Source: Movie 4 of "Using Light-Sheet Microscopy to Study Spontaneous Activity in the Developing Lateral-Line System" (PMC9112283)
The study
The authors use light-sheet microscopy and genetically encoded calcium indicators in living, intact zebrafish larvae to study calcium signals, without any external stimulus, in the cells of lateral-line neuromasts (small superficial sensory organs made of hair cells surrounded by supporting cells).

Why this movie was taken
To record two cell types at once in one immature neuromast at day 3. The double-transgenic larva expresses the cytosolic red indicator RGECO1 in hair cells (magenta) and the cytosolic green indicator GCaMP6s in supporting cells (green); both get brighter when calcium rises. The larva is anaesthetised for mounting, pinned and paralysed with α-bungarotoxin; no test drug is mentioned for this movie. Single panel, partial maximum projection, one two-color volume every 5 s (green then red within about 0.24 s). The printed clock runs from 0 to 945 s (the legend says 900 s). Scale bar 5 µm.

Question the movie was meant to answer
How does calcium behave over time in individual hair cells and supporting cells, and is there any relationship within or between the two cell types?

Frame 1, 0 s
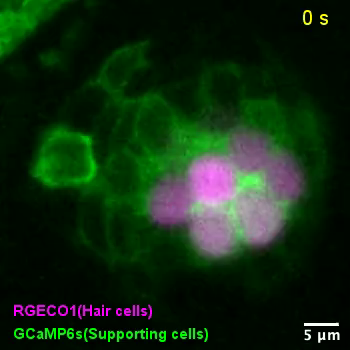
This immature neuromast pairs about six visible hair cells, clustered as rounded RGECO1-filled bodies, with supporting cells that wrap and surround them. In a working neuromast, deflection of the hair bundle opens mechanotransduction channels, the hair cell depolarises, and calcium entering through CaV1.3 channels drives glutamate release onto afferent neurons. Supporting cells insulate the hair cells, help control their ionic surroundings and serve as a source of new ones. Immature hair cells elsewhere, as in the mammalian cochlea, also signal without stimulation, and supporting cells there can trigger that activity. With muscle paralysed and no stimulus applied, this recording asks whether either cell type here generates calcium signals on its own, and whether they are linked.

At the start the cells are unequal: one hair cell has much stronger RGECO1 signal than its neighbours, and one peripheral supporting cell outshines most others, with GCaMP6s concentrated in a rim around a dimmer interior, probably the nucleus, from which the indicator is largely excluded. Either could be caught mid-transient or simply express more indicator; only change over time can tell. Two hair cells also carry GCaMP6s signal, perhaps from supporting cells overlapping in the projection, or from indicator within the hair cells themselves.

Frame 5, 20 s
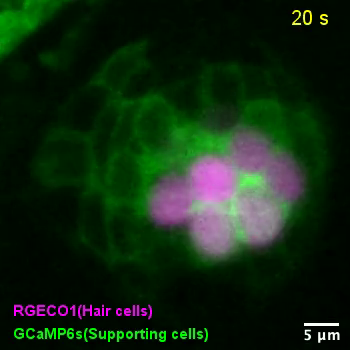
The bright peripheral supporting cell was caught in a calcium transient, which settles the earlier question of signal versus high expression. Its GCaMP6s signal holds through about 10 s, then falls steeply by 15 s and by 20 s is as dim as its neighbours', while the cell keeps its outline and position. Loss of indicator or movement out of focus is therefore unlikely. Calcium was probably released from the endoplasmic reticulum or entered across the membrane, then was cleared by SERCA and plasma-membrane pumps. GCaMP6s itself takes a second or more to dim, so the fall fits clearance over several seconds. The onset came before the recording, so the trigger is unknown.

No adjoining supporting cell flares as this one fades, so there is no sign here of a wave spreading through gap junctions or released ATP. The brightest hair cell dims only modestly and the hair cell beside it, toward the active supporting cell, brightens slightly. Both changes are too small to show coupling.

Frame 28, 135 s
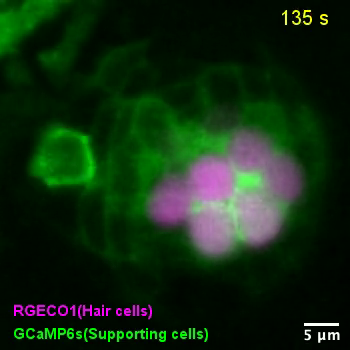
A single peripheral supporting cell fires a strong calcium transient, in the same outline as the cell active at the start. Its GCaMP6s rests through 125 s, is half-way up at 130 s and peaks all around its cytoplasmic rim at 135 s, so calcium rose within about 10 s after well over a minute of quiet. A repeat in one cell suggests intrinsic excitability, perhaps IP3-driven release from refilled endoplasmic reticulum stores, though a local signal such as ATP could also trigger it. The supporting cells between it and the hair cells stay dim, with no sign of strong gap-junctional spread.

The hair cells had their own activity during that quiet. The central one rises about 15% at 30 s, holds a plateau to about 70 s and falls by 85 s, which looks like a sustained calcium rise, perhaps CaV1.3 entry, that then ends. A lower hair cell, one of the GCaMP6s-positive pair, brightens by about 10% from 100 to 115 s and is back near baseline by 125 s. No hair cell flares with the supporting-cell transient itself, so coupling remains unsupported.

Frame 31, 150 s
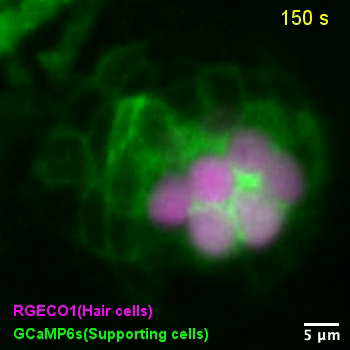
A second supporting cell starts a calcium transient while the peripheral cell recovers. The peripheral cell's GCaMP6s signal is still high at 140 s, drops sharply by 145 s and is back to its resting level by 150 s, the same several-second clearance as after its first event. Between it and the hair cells, a narrow, elongated supporting cell begins to brighten at 145 s and is clearly brighter at 150 s, strongest toward its end farther from the hair cells. The signal outlines the cell's length, so calcium is probably rising through its thin cytoplasm.

The order raises the possibility of signalling between the cells, for instance by ATP or IP3. However, the second cell lags the first by at least 10 s, long for diffusion over a few micrometres, and no follower appeared after the first event. Independent firing fits equally well. RGECO1 in the hair cells barely changes, so neither supporting-cell event has yet evoked a hair-cell response.

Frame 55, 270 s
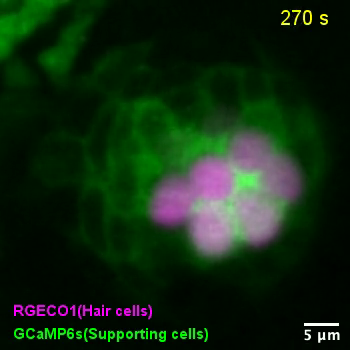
The strong supporting-cell events end, while the central hair cell raises its calcium twice. The narrow supporting cell's GCaMP6s is back near rest by about 165 s, so its transient lasted about 20 s. Right after its peak, the central hair cell's RGECO1 rises about 13%, from 150 to 160 s, then falls to a low near 195 s. It climbs again to a similar peak at 240 s and drops by 255 s. In zebrafish hair cells, blocking CaV1.3 abolishes spontaneous presynaptic calcium signals (PMC6879205), so CaV1.3 entry is a likely source here. Supporting-cell ATP could have prompted the first rise, but the equally large second one has no such leader.

The other hair cells do not share the two peaks. As the central cell falls at 255 s, the lower hair cell touching it brightens about 8% and stays up, so the two move in opposite directions.

Two more supporting cells show weaker signals. One at the outer margin, beyond the narrow cell, stays modestly raised from about 185 to 225 s. Another, outside the hair cells on the far side, rises and falls between 240 and 265 s, nearly doubling its dim baseline at 250 s. The latter is a real transient that begins as the central hair cell peaks, but they are not adjacent.

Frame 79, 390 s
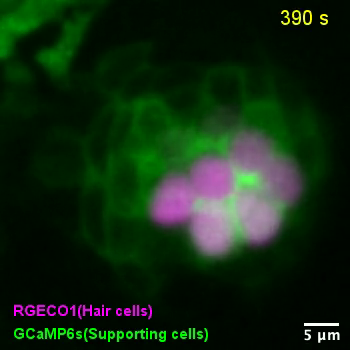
A hair cell now produces the clearest hair-cell calcium transient so far. The cell, one of the two that also carry GCaMP6s signal, is near baseline at 320 s, flares by about a third at 330 to 335 s and is back by 350 s. Calcium therefore rose and was cleared within about 30 s, probably entering through CaV1.3 channels during a spontaneous depolarisation, with resting mechanotransduction current a possible driver. Its GCaMP6s-channel signal rises in step, but hair cells with little resting GCaMP6s show the same proportion of rise, so bleed-through between channels is the likelier source.

The outermost hair cell on the opposite side of the cluster rises more slowly, from about 325 s to a peak at 345 to 355 s, and has mostly declined by 375 s. The central hair cell dims by about 20% between 335 and 360 s. The hair cell between the two active ones changes by only a few percent, which argues against a wave passing from cell to cell. No supporting cell flares before or during these rises. Only a brief brightening in a supporting cell at the far margin, in the single frame at 370 s, comes later. Hair cells therefore appear able to signal without an obvious supporting-cell trigger.

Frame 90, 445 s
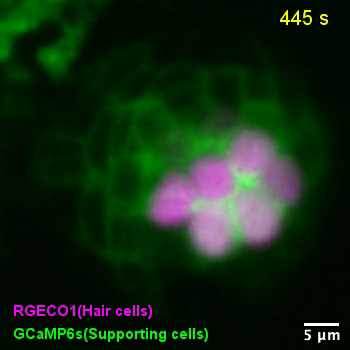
Another hair cell now begins a calcium transient, so spontaneous signalling is not restricted to the cells active earlier. This cell, on the opposite side of the cluster from the outermost hair cell and touching the central one, is near its baseline through 430 s. Its RGECO1 climbs from 435 s and is about 25% higher at 445 s, so calcium rose within about 15 s. Opening of CaV1.3 channels during a spontaneous depolarisation is a likely source. Its GCaMP6s-channel signal rises in proportion, as in other hair cells, which fits bleed-through.

The central hair cell rises about 12% from 430 to 445 s, mostly by 435 s, slightly ahead of its neighbour's main rise. The outermost hair cell also rises, by under 10%, while the remaining hair cells barely change. These small, near-simultaneous changes could reflect weak shared drive but are within the range of each cell's own fluctuations. The surrounding supporting cells stay at rest, and the strong GCaMP6s patch between the hair cells does not brighten beforehand, so no supporting-cell trigger is visible.

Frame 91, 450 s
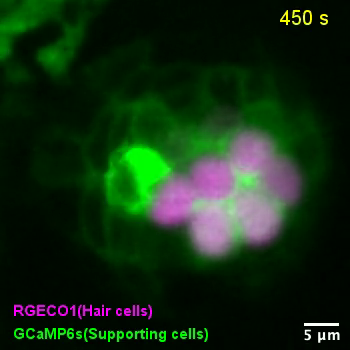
A supporting cell beside the outermost hair cell now fires the strongest supporting-cell transient so far. Its GCaMP6s goes from rest to display saturation within one 5 s interval, a speed that suggests regenerative release from the endoplasmic reticulum, probably through IP3 receptors, though entry across the membrane is possible. The signal fills a wedge of cytoplasm facing the outermost hair cell and continues as a thinner rim around a dark interior, probably the nucleus, so calcium has risen across most of the cell. A second, overlapping cell cannot be excluded.

The timing follows the hair-cell transient at 445 s by 5 s, but the place does not match. The hair cell that flared lies across the cluster, roughly 17 µm away, and is still near its peak. The outermost hair cell, which touches this supporting cell, has risen by less than 10%. Direct signalling from the flaring hair cell to an adjoining supporting cell therefore cannot explain the pair. ATP diffusing across the cluster is possible, but no supporting cell nearer the flaring hair cell responds, so chance is the simpler reading.

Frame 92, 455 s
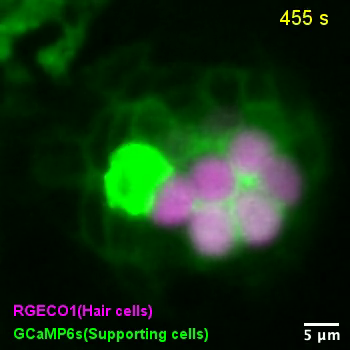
The supporting-cell calcium transient is still growing, and high calcium now extends from the side facing the outermost hair cell across to the far side. At 450 s, GCaMP6s saturated the display only in the wedge beside the hair cell, with a weaker rim beyond it. By 455 s nearly the whole profile is saturated and the dark interior has shrunk to a small slit. Calcium-induced release through IP3 receptors could carry the rise across these few micrometres within 5 s. In mouse supporting cells, waves attributed to that mechanism cross a cell at about 25 µm/s (PMC8455828). The presumed nucleus may be filling by diffusion through nuclear pores, or be masked by bright cytoplasm above and below it in the projection.

Alternatively, wedge and rim are two cells and the second has just been recruited, which would mean local spread; saturation hides any boundary. Either way, the signal stops sharply at the outer edge and the surrounding supporting cells remain at rest. The adjoining hair cell's RGECO1 does not rise, so this stronger flare produces no visible hair-cell response so far.

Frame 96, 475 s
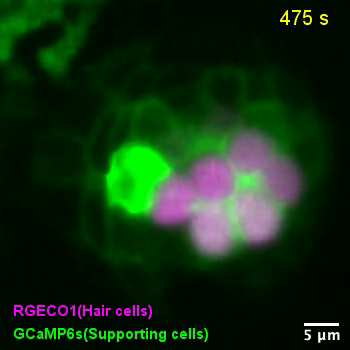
The active supporting cell passes the peak of its calcium transient and begins to recover, with clearance now outpacing release or entry. GCaMP6s is strongest at 460 to 465 s, when the dark interior almost vanishes. That interior reopens in the same place by 470 s and is larger at 475 s, while the far rim thins and the wedge facing the outermost hair cell stays saturated. The wedge may simply hold a thicker layer of cytoplasm, so order of dimming need not mean calcium is pumped out faster on the far side; two overlapping cells also remain possible.

Signal has been high for at least 25 s, longer than the narrow cell's transient, probably because a larger calcium load takes SERCA and plasma-membrane pumps longer to clear, or because IP3 production or store-operated entry continues. Despite this, neighbouring supporting cells stay at rest and the adjoining hair cell's RGECO1 stays nearly level, which argues against strong onward spread or an effect on that hair cell. The hair cell across the cluster that flared at 445 s has meanwhile returned close to its baseline.

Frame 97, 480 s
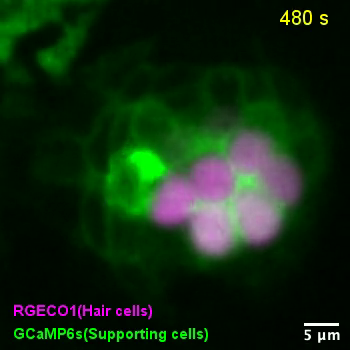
The supporting cell now clears calcium quickly from most of its cytoplasm, about 30 s after its transient began. GCaMP6s falls from saturation to a moderate level around the rim and along much of the side facing the outermost hair cell within 5 s, and the dark interior, probably the nucleus, reopens fully. SERCA and plasma-membrane pumps have probably overtaken a failing release or entry. GCaMP6s responds steeply to calcium, and saturation hid any earlier decline, so the true fall may be more gradual.

Only a cap of cytoplasm, pointing toward the junction of the outermost and central hair cells, stays saturated. It could be a thicker region or a site of continuing release. Because calcium should even out over a few micrometres within seconds, its sharp border strengthens the case for a second, overlapping cell, although clipping also sharpens edges. The adjoining hair cell's RGECO1 stays nearly level and the other supporting cells remain at rest, so onward signalling is still not seen.

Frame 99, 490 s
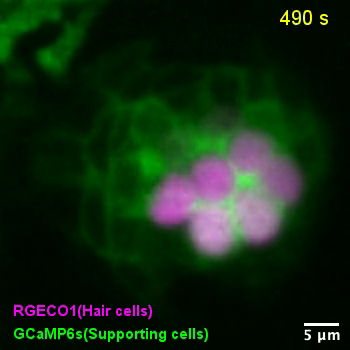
The supporting cell has almost finished clearing its calcium load, ending a transient of about 40 s, the strongest supporting-cell event so far. GCaMP6s in the rim is close to the level of resting neighbours by 490 s. The cap near the two hair cells falls out of saturation by 485 s and is only moderately bright at 490 s, so release or entry has probably stopped there too, leaving SERCA and plasma-membrane pumps to restore rest.

The cap shrinks inward and its border softens as it dims. That weakens the earlier argument that its sharp edge marked a second cell, since clipping over thicker cytoplasm could produce it, but overlapping cells remain possible.

No other supporting cell flares, so even this large event stayed local. The adjoining hair cell's RGECO1 has stayed level through the whole recovery, so no response to the supporting cell is seen. One of the lower GCaMP6s-positive hair cells reaches the top of a slow upward drift at 490 s, a change of only a few percent over the transient that need not be related.

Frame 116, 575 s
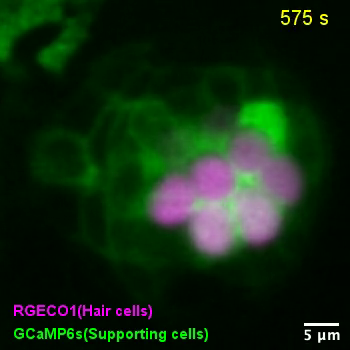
A supporting cell on the opposite side of the hair-cell cluster from the last strong responder now fires. It is at rest at 565 s, rising at 570 s and high at 575 s, so calcium rose within 10 s, probably by regenerative release from IP3-sensitive stores. Signal fills a broad cell body and tapers along the adjoining hair cell, the one that flared at 445 s. That hair cell's RGECO1 stays flat, so a hair-cell rise is not needed to fire a neighbouring supporting cell.

The peripheral supporting cell active at 0 and 135 s brightens abruptly at the same 570 s frame, strongest at its inner corner, and is already fading at 575 s. The two cells lie nearly 30 µm apart with no active cell between them. A shared signal is possible, but sampling every 5 s cannot exclude coincidence.

Two smaller signals come first. A supporting cell outside the cluster, apparently the one active near 250 s, is modestly raised from about 515 to 555 s. The GCaMP6s-rich patch enclosed by the hair cells jumps by about 15% at 540 s and decays by 560 s, while RGECO1 around it stays flat. Supporting-cell calcium can therefore rise right against hair cells without any visible hair-cell response.

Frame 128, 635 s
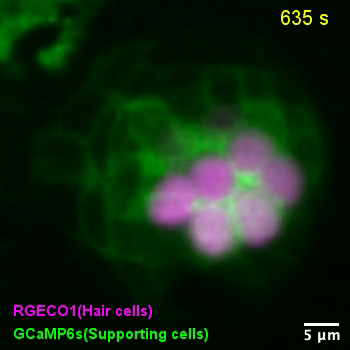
The supporting cell beside the hair-cell cluster fires a second, slightly larger calcium spike before settling, so a single supporting cell can oscillate within one episode. Its GCaMP6s falls about half-way to rest by 585 s, peaks again at 595 to 600 s, declines by 605 s and is close to rest from 615 s. The 20 to 25 s between peaks, without full recovery in the trough, fits repeated release through IP3 receptors: calcium closes the receptors, SERCA partly refills the store, and lingering IP3 reopens them. Pulsed entry across the membrane, or repeated ATP stimulation from outside, could look the same.

The adjoining hair cell's RGECO1 stays level through both spikes, and no neighbouring supporting cell flares, so the signal again stays local. The peripheral cell is back near rest by 585 s and does not join the second spike, so the two are not locked together.

A lower hair cell, not touching the spiking supporting cell, rises by about 10% to a peak at 610 s and falls by 620 s. At 635 s the outermost hair cell is slightly brighter, possibly starting a rise of its own.

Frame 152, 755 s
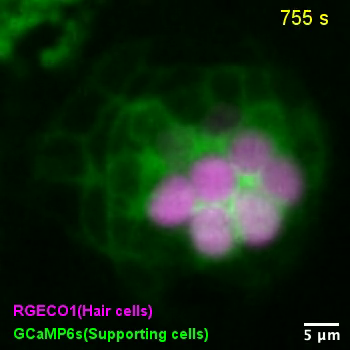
The hair cells keep fluctuating while most supporting cells stay quiet, so much of the two cell types' activity looks independent. The outermost hair cell was in a small calcium rise at 635 s. Its RGECO1 falls by 655 to 675 s, recovers by 695 s, peaks again near 715 s and eases slightly by 735 s. Repeated small rises in one cell fit intermittent CaV1.3 opening near its resting potential. The central hair cell, touching it, brightens modestly from about 695 s and stays brighter. The two could be weakly coupled, but the other hair cells do not clearly follow, so chance overlap is as likely.

One supporting cell does signal. A peripheral cell next to the one active at 0 and 135 s brightens between 655 and 670 s, rising by nearly half of its dim baseline at 660 s. The adjoining peripheral cell changes barely at all, so this transient too stays essentially in one cell, and it comes while the outermost hair cell's signal is low. The supporting cell that flared at 450 s stays at rest through its neighbouring hair cell's repeated small rises.

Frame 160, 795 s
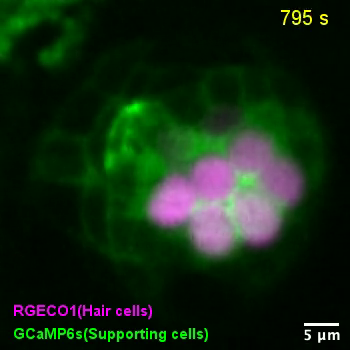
The outermost hair cell fires a stronger calcium transient than its last rises, and supporting-cell cytoplasm near and farther from it rises almost with it. RGECO1 is up at 770 s, peaks at 775 s and eases by 790 s, which fits CaV1.3 entry during a larger depolarisation. The central hair cell stays nearly level. A band of GCaMP6s-filled cytoplasm squeezed between the outermost hair cell and its lower neighbour begins to brighten at about 765 s, peaks with the hair cell at 775 s and fades by 785 s. Bleed-through from RGECO1 should be too small and wrongly placed to explain it.

A supporting cell farther out, in the same place as the narrow cell of 150 s, rises at 775 s along a curved edge and inner strands, dips by 790 s and peaks again at 795 s. Two pulses suggest repeated store release. The peripheral supporting cell outside it then shows a small, brief rise at 785 s.

This is the closest grouping of both cell types so far. The inner band starts no later than the hair cell, so a supporting-cell trigger, a hair-cell trigger or a shared one all fit. ATP could link them, but one grouping may still be chance.

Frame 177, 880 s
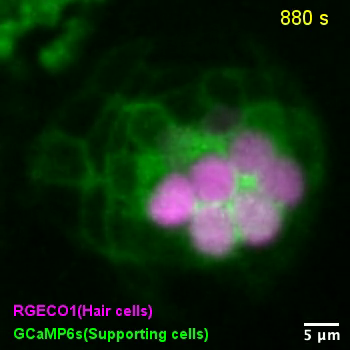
The curved supporting cell adds a third, weaker calcium pulse and then settles, so its activity looks like a damped oscillation. GCaMP6s along its edge is low at 810 s, up again at 825 s, fading by 840 s and near rest by 855 s. Each pulse probably releases calcium from a partly refilled store through IP3 receptors while IP3 runs down, although fading ATP stimulation from outside could look the same. The peripheral supporting cell outside it again brightens slightly, at 835 s, about 10 s after this pulse peaks, as it did 10 s after the first pulse began. That delayed, weak following hints at signalling between these two cells, although the peripheral cell has also fired without it.

The outermost hair cell does not fall with the supporting cell: its RGECO1 climbs unevenly, is high at 835 s and again at 865 s, and falls by 880 s, consistent with sustained or repeated CaV1.3 entry. The supporting cell is silent during the second maximum, which weakens the idea that this hair cell reliably drives it. The central hair cell dips around 830 to 840 s and recovers by 870 s, a further argument against strong coupling between these two hair cells.

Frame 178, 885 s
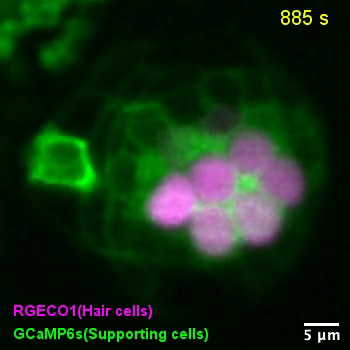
A peripheral supporting cell, separated from the outermost hair cell by several micrometres of other supporting cells, fires its strongest calcium transient. It is apparently the cell that fired strongly at 0 and 135 s and more weakly near 570, 785 and 835 s, so its events vary in size and come at irregular intervals. Its GCaMP6s goes from near rest to display saturation at its brightest points within 5 s, fast enough to suggest regenerative store release through IP3 receptors, although entry across the membrane could do the same. The interior, probably the nucleus, brightens less.

The corner nearest the inner supporting cells is brightest, which may mark an early release site or just thicker cytoplasm. Those inner cells stay at rest, including the curved cell that pulsed before its last two weak events, so no wave is seen arriving or leaving and this event needs no such leader. The outermost hair cell's RGECO1 is slightly higher than at 880 s, but it was already fluctuating. Diffusible ATP could skip the intervening cells, but independent firing is the simpler reading.

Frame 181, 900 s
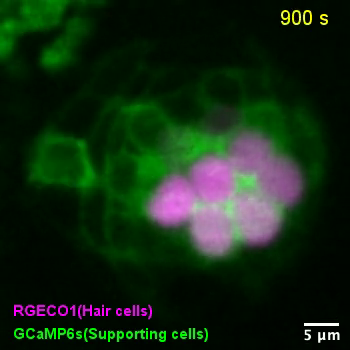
The peripheral supporting cell clears its calcium in a single decline, with no second pulse so far, unlike the supporting cell that pulsed repeatedly between 775 and 840 s. Its GCaMP6s eases slightly by 890 s, falls clearly by 895 s and still keeps about 40% of its rise at 900 s. A rise within 5 s followed by a smooth decline over more than 15 s fits a brief release that shuts off, leaving SERCA and plasma-membrane pumps to remove the calcium. The corner that was brightest at onset is still the brightest part, which favours thicker cytoplasm there over a special release site.

The outermost hair cell's RGECO1 falls by about a tenth over the same interval, but it was already fluctuating, so this does not establish coupling. The patch of supporting-cell cytoplasm between the two, beside the hair cell, does not brighten, and no other supporting cell flares, so the signal again shows no sign of spreading.

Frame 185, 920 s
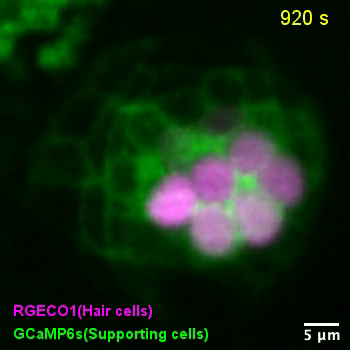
The outermost hair cell starts another calcium rise while the peripheral supporting cell finishes its recovery. Its RGECO1 dips at 905 s, is clearly higher by 910 s and stays high through 920 s. A rise within 5 s followed by a plateau fits sustained or closely repeated CaV1.3 entry that clearance does not overcome. The central hair cell touching it dims gradually, so the two again fail to rise together.

The peripheral supporting cell's GCaMP6s fades into the level of its neighbours by about 915 s, so full clearance takes about 30 s, with a slow tail as pumps work on a shrinking calcium load. No second pulse follows.

The supporting-cell patch beside the outermost hair cell is only a few percent brighter from about 905 to 910 s and fluctuates after that. A change this small is no more than its ordinary variation. No transient develops there and no spread is evident, so this hair-cell rise has no visible supporting-cell partner.

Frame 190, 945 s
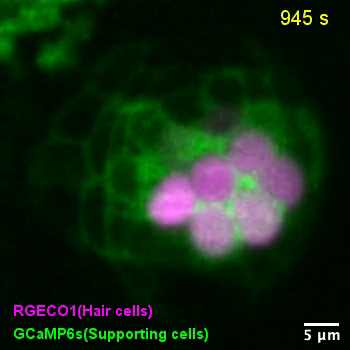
The outermost hair cell holds its calcium high to the end of the recording, so the rise that began near 910 s is a plateau lasting at least 35 s. Its RGECO1 sags only slightly around 930 to 935 s and is strong again by 940 s, which fits CaV1.3 entry, steady or closely repeated, roughly balancing clearance. The central hair cell touching it stays nearly level. The hair cell across the cluster that flared at 445 s drifts up by about 10% by 940 s, too slowly to be a clear transient.

No supporting cell fires. The patch beside the active hair cell stays moderate and level while the hair cell remains high, which argues against local signalling here. The peripheral supporting cell stays at rest. Supporting-cell cytoplasm on the far side, next to the drifting hair cell, brightens faintly by 940 to 945 s, too little to call a transient.

Across the recording, both cell types signal without an applied stimulus, mostly one cell at a time. The near-simultaneous rises around 775 s and the delayed weak responses of the peripheral cell leave occasional communication possible, but no consistent coupling is visible.

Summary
Hair cells convert bundle deflection into calcium-driven transmitter release, while supporting cells insulate them and regulate their ionic surroundings. In this immature neuromast, both cell types signal without an applied stimulus.

The supporting cells mostly rest between abrupt transients. A peripheral cell fires strongly at 0, 135 and 885 s and weakly at 570, 785 and 835 s. A narrow cell inside it fires at about 150 s, and apparently the same cell pulses three times between 775 and 825 s. A cell beside the outermost hair cell is active from 450 to 490 s, and one across the cluster spikes twice between 570 and 605 s. Weaker transients appear elsewhere near 185 to 225, 250, 515 to 555 and 660 s, and in the patch enclosed by hair cells at 540 s. Store release and pump clearance could explain these shapes, but the movie does not identify the calcium source.

The hair cells vary from brief flares to long plateaus. The central one is high from 30 to 70 s and peaks at 160 and 240 s. One of the GCaMP6s-positive pair flares at 330 s, and the hair cell across the cluster from the outermost flares at 445 s. The outermost rises slowly to 345 to 355 s and again near 715, 775, 835 and 865 s, then holds high from 910 to 945 s. In zebrafish hair cells, blocking CaV1.3 abolishes spontaneous presynaptic calcium signals (PMC6879205).

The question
The movie answers this partly. It clearly shows spontaneous calcium signals in both cell types: supporting-cell transients last roughly 10 to 40 s and differ between cells, while hair cells show flares of about 30 s, slower fluctuations and plateaus. Within each type, cells mostly act alone, with no visible wave. Supporting cells of the newborn mouse utricle behave similarly, with unsynchronised transients lasting 10 to 30 s (PMC6514437).

There are hints of relation. Among supporting cells, the peripheral cell's weak events at 785 and 835 s come about 10 s after pulses of the narrow cell, but at 135 to 150 s the order is reversed, and at 0 and 885 s no partner fires. Between types, the outermost hair cell, a band of supporting-cell cytoplasm against it and the narrow cell all rise within 765 to 775 s. The 445 to 450 s pair does not help, because that hair cell lies across the cluster from the supporting cell. Other hair-cell rises had no follower, and the 570 s event had no hair-cell leader. Occasional communication remains possible, but one neuromast, 5 s sampling and no perturbation cannot establish or exclude it.

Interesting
First, the hair cells trade rank: the central cell is brightest at 0 s, the outermost briefly overtakes it near 345 s and leads steadily from about 760 s. This may mean calcium drifts independently over minutes. I am fairly confident of the change, less of its cause, since bleaching or small shifts in focus may contribute. A calcium-insensitive reference in the same cells, with isradipine to block CaV1.3, would test it.

Second, supporting cells differ in rhythm, and the same cell can differ between episodes: the narrow cell gives one transient at 150 s but three pulses from 775 s. Varying IP3 levels or input could explain this better than fixed subtypes; confidence is moderate, given few events. Longer recordings and blocking IP3 receptors or purinergic signalling would help.

Third, two faint bodies near the cluster slowly gain RGECO1 signal over the recording. They might be young hair cells emerging from GCaMP6s-expressing precursors. Confidence is low, because focus drift, out-of-focus cells or bleed-through could look similar. Full-depth imaging over hours with an atoh1a reporter would decide.

